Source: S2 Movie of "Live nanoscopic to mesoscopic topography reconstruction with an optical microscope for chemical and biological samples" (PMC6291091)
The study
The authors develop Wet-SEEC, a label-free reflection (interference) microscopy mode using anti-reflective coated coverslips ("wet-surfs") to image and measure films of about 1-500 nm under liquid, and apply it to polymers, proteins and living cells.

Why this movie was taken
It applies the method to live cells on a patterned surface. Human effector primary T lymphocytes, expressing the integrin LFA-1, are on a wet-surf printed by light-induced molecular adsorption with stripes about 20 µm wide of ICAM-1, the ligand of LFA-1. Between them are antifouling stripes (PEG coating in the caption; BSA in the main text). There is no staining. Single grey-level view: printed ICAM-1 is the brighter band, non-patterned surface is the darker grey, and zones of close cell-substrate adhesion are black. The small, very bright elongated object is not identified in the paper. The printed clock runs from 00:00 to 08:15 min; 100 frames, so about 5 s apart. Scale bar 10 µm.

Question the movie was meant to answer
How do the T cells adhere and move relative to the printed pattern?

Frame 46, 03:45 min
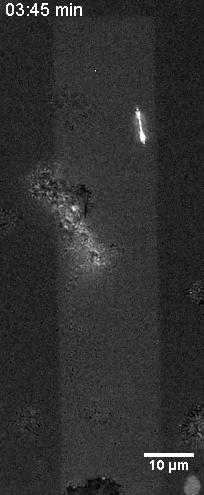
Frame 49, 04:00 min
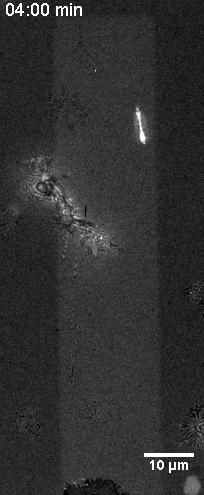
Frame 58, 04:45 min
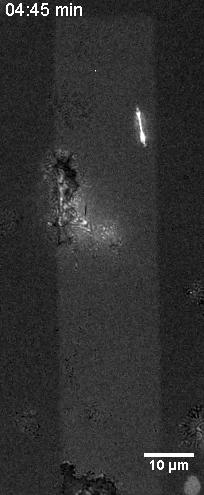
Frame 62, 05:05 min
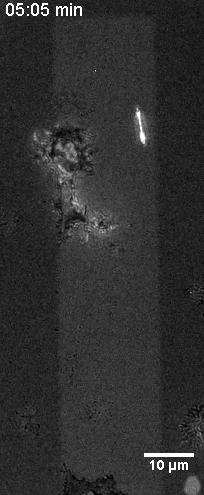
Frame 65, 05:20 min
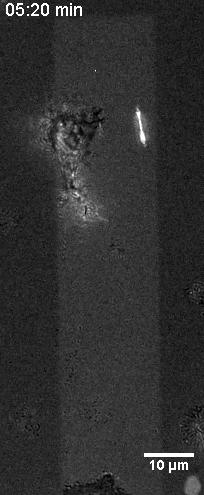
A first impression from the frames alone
Cell body keeps moving while very dark close contact is almost absent. Seen: broad dark pads are lost by about 03:45, yet the front creeps over the border and the uropod is still drawn forward. Around 05:40-05:50 the front runs several micrometres along ICAM-1 with little very dark contact. The first episode is partly over antifouling surface and the second is on ligand, so absence of ligand cannot explain both. Established: effector T cells can swim beside antifouling surfaces (PMC8058417). Inference: the cell may switch between gripping and low-adhesion propulsion, or use contacts too small or too loose to appear black. The second run passes over and just beyond a speckled patch already on the surface, so local surface residue is a competing explanation for that episode only.

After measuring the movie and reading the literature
T cell stalls around loss of close contact
One crawling T cell twice lost almost all of its black close-contact footprint; both times its front went on for only about 10 to 30 seconds before stalling, and advance picked up again as the footprint returned, although the front also paused once while the footprint was large.

What cannot be shown comes first. This is one cell with two episodes; there is no LFA-1 blockade, traction or calibrated height. Black area does not predict front speed and predicts centroid speed only weakly (shifted-data p 0.06-0.16). The front also stalls once, in frames 31-36, with 18 µm² of black contact. Contact as the cause of the starts and stops is therefore untested.

The first reader saw a T cell that seemed to keep travelling after losing its black, close-contact footprint, and suggested either low-adhesion propulsion or contacts too small to look black. The loss is real. Black area falls from 13-17 µm² to 0.26 µm² in frames 44-57, with zero in 49-56, and to 0.02 µm² in 69-73. The second cell stays black by the same threshold and dust and stripe edges do not change, so this is not focus or lighting.

The travel is brief. In the first episode the front leans over the antifouling border and advances 4-5 µm in 25 s. It then goes back about 3 µm while the internal texture makes no net movement. Thin tethers remain on the ligand, and a new protrusion grows along the border. Advance and black return within the same frame, so their order is not resolved.

In the second episode the front runs up to 9 µm in 30 s along the ICAM-1 border, but the interior moves about 2 µm and the cell lengthens from 26 to 31 µm. This is largely extension, and its size depends on the edge setting. The front then stalls while a grey wedge beneath it darkens to black, and advance resumes. A speckled patch under this run may contribute.

So front stalls follow near-loss of black in 2 of 2 episodes, and a centroid stall is robust in 1 of 2. The best reading, at about 60%, is ordinary stepping: protrusion and recoil briefly outlast the pad, then a new one forms. Steering away from the border, or contacts that are there but not black, remain open. In the authors' simulation Wet-SEEC barely changes for gaps of 0-50 nm, so 'not black' is not 'not touching'. Sustained low-adhesion propulsion does not fit the backward stretch; a coasting phase of 10-30 s cannot be excluded.

The paper says only that black contact is confined to ICAM-1 and that cells follow the stripes, and no Fig 4 panel falls in a black-free stretch. Stepping lymphocytes with discontinuous attachment are described (PMC8880896), as is poor displacement without attachment in B cells. What is left is a timed example in one cell.

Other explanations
1. Steering rather than grip (about 15%). The front leaves the border, is withdrawn, and a new one is grown; contact loss only accompanies this. For: reorientation in frames 53-57 and the front stall with contact at 31-36. Against: does not fit episode 2, where direction is unchanged.

2. Contacts present but not black (too small, loose or young) with grip unchanged (about 15%). For: intermediate grey at 44-46 and 70-76; S1 Fig simulates only about -0.1 contrast change for a suspended specimen over 0-50 nm, and the grey level is uncalibrated. Against: unchanged grip does not predict the stalls. Small contacts are otherwise compatible with the best explanation.

3. Low-adhesion, swimming-like propulsion (about 7%). For: 2.9 µm in 10 s at frames 47-49 with almost no black; T cells of this type swim over antifouling surfaces (PMC8058417). Against: net backward in 49-57, the longest black-free stretch; tethers visible.

4. Focus or lighting (<3%): second cell stays black, static objects sharp.

5. Speckled patch under episode 2, and lamella-thickness interference: neither can be excluded; the patch does not apply to episode 1.

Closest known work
Nearest opened: PMC8880896, a modelling paper summarising Jacobelli 2009 (not opened). T cells walk on casein with multiple temporary adhesion zones and mostly slide on ICAM-1 with one continuous contact; stepping means discontinuous attachment. Same: intermittent contact in a moving lymphocyte. Left as new: only that one effector T cell on an ICAM-1 stripe nearly loses its pad twice beside a PEG border, with timing.

PMC5895587 (opened): B cells by IRM/TIRF; without detectable attachment they protrude but displace little, with dynamic patches they displace far. Differs: B cells, other matrix, between cells.

PMC8058417 (opened): effector T cells swim beside Pluronic without adhesion; LFA-1 adhesion high at front, low at rear. Differs: separate surfaces; no switching in the passages read.

PMC2994845 (opened): T cells on ICAM-1 lengthen when the rear is held by calpain inhibition. Like the elongation here, without a drug.

PMC10427406 (abstract opening only): macrophages cross PEG gaps anchored on adhesive regions; other cell and mode.

PMC7499394 (swimming T cells): not available.

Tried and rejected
Drift, repeats, brightness or focus change: rejected. Sustained travel without black contact: rejected for episode 1 at all 4 edge settings; in episode 2 the front result depends on the setting (1.0-6.9 µm over 68-75) while the texture stops after frame 71. Speed set by black area: not established (p 0.06-0.66 over 3 windows, 2 darkness levels, front and centroid). Stalls only when black is absent: rejected (31-36). Black returning before advance: unresolved at 5 s. Complete absence of contact in episode 2: not supported. Calibrated height: impossible from one grey channel. Frames 1-6 and 94-100: cell meets the frame edge, reported but not counted.

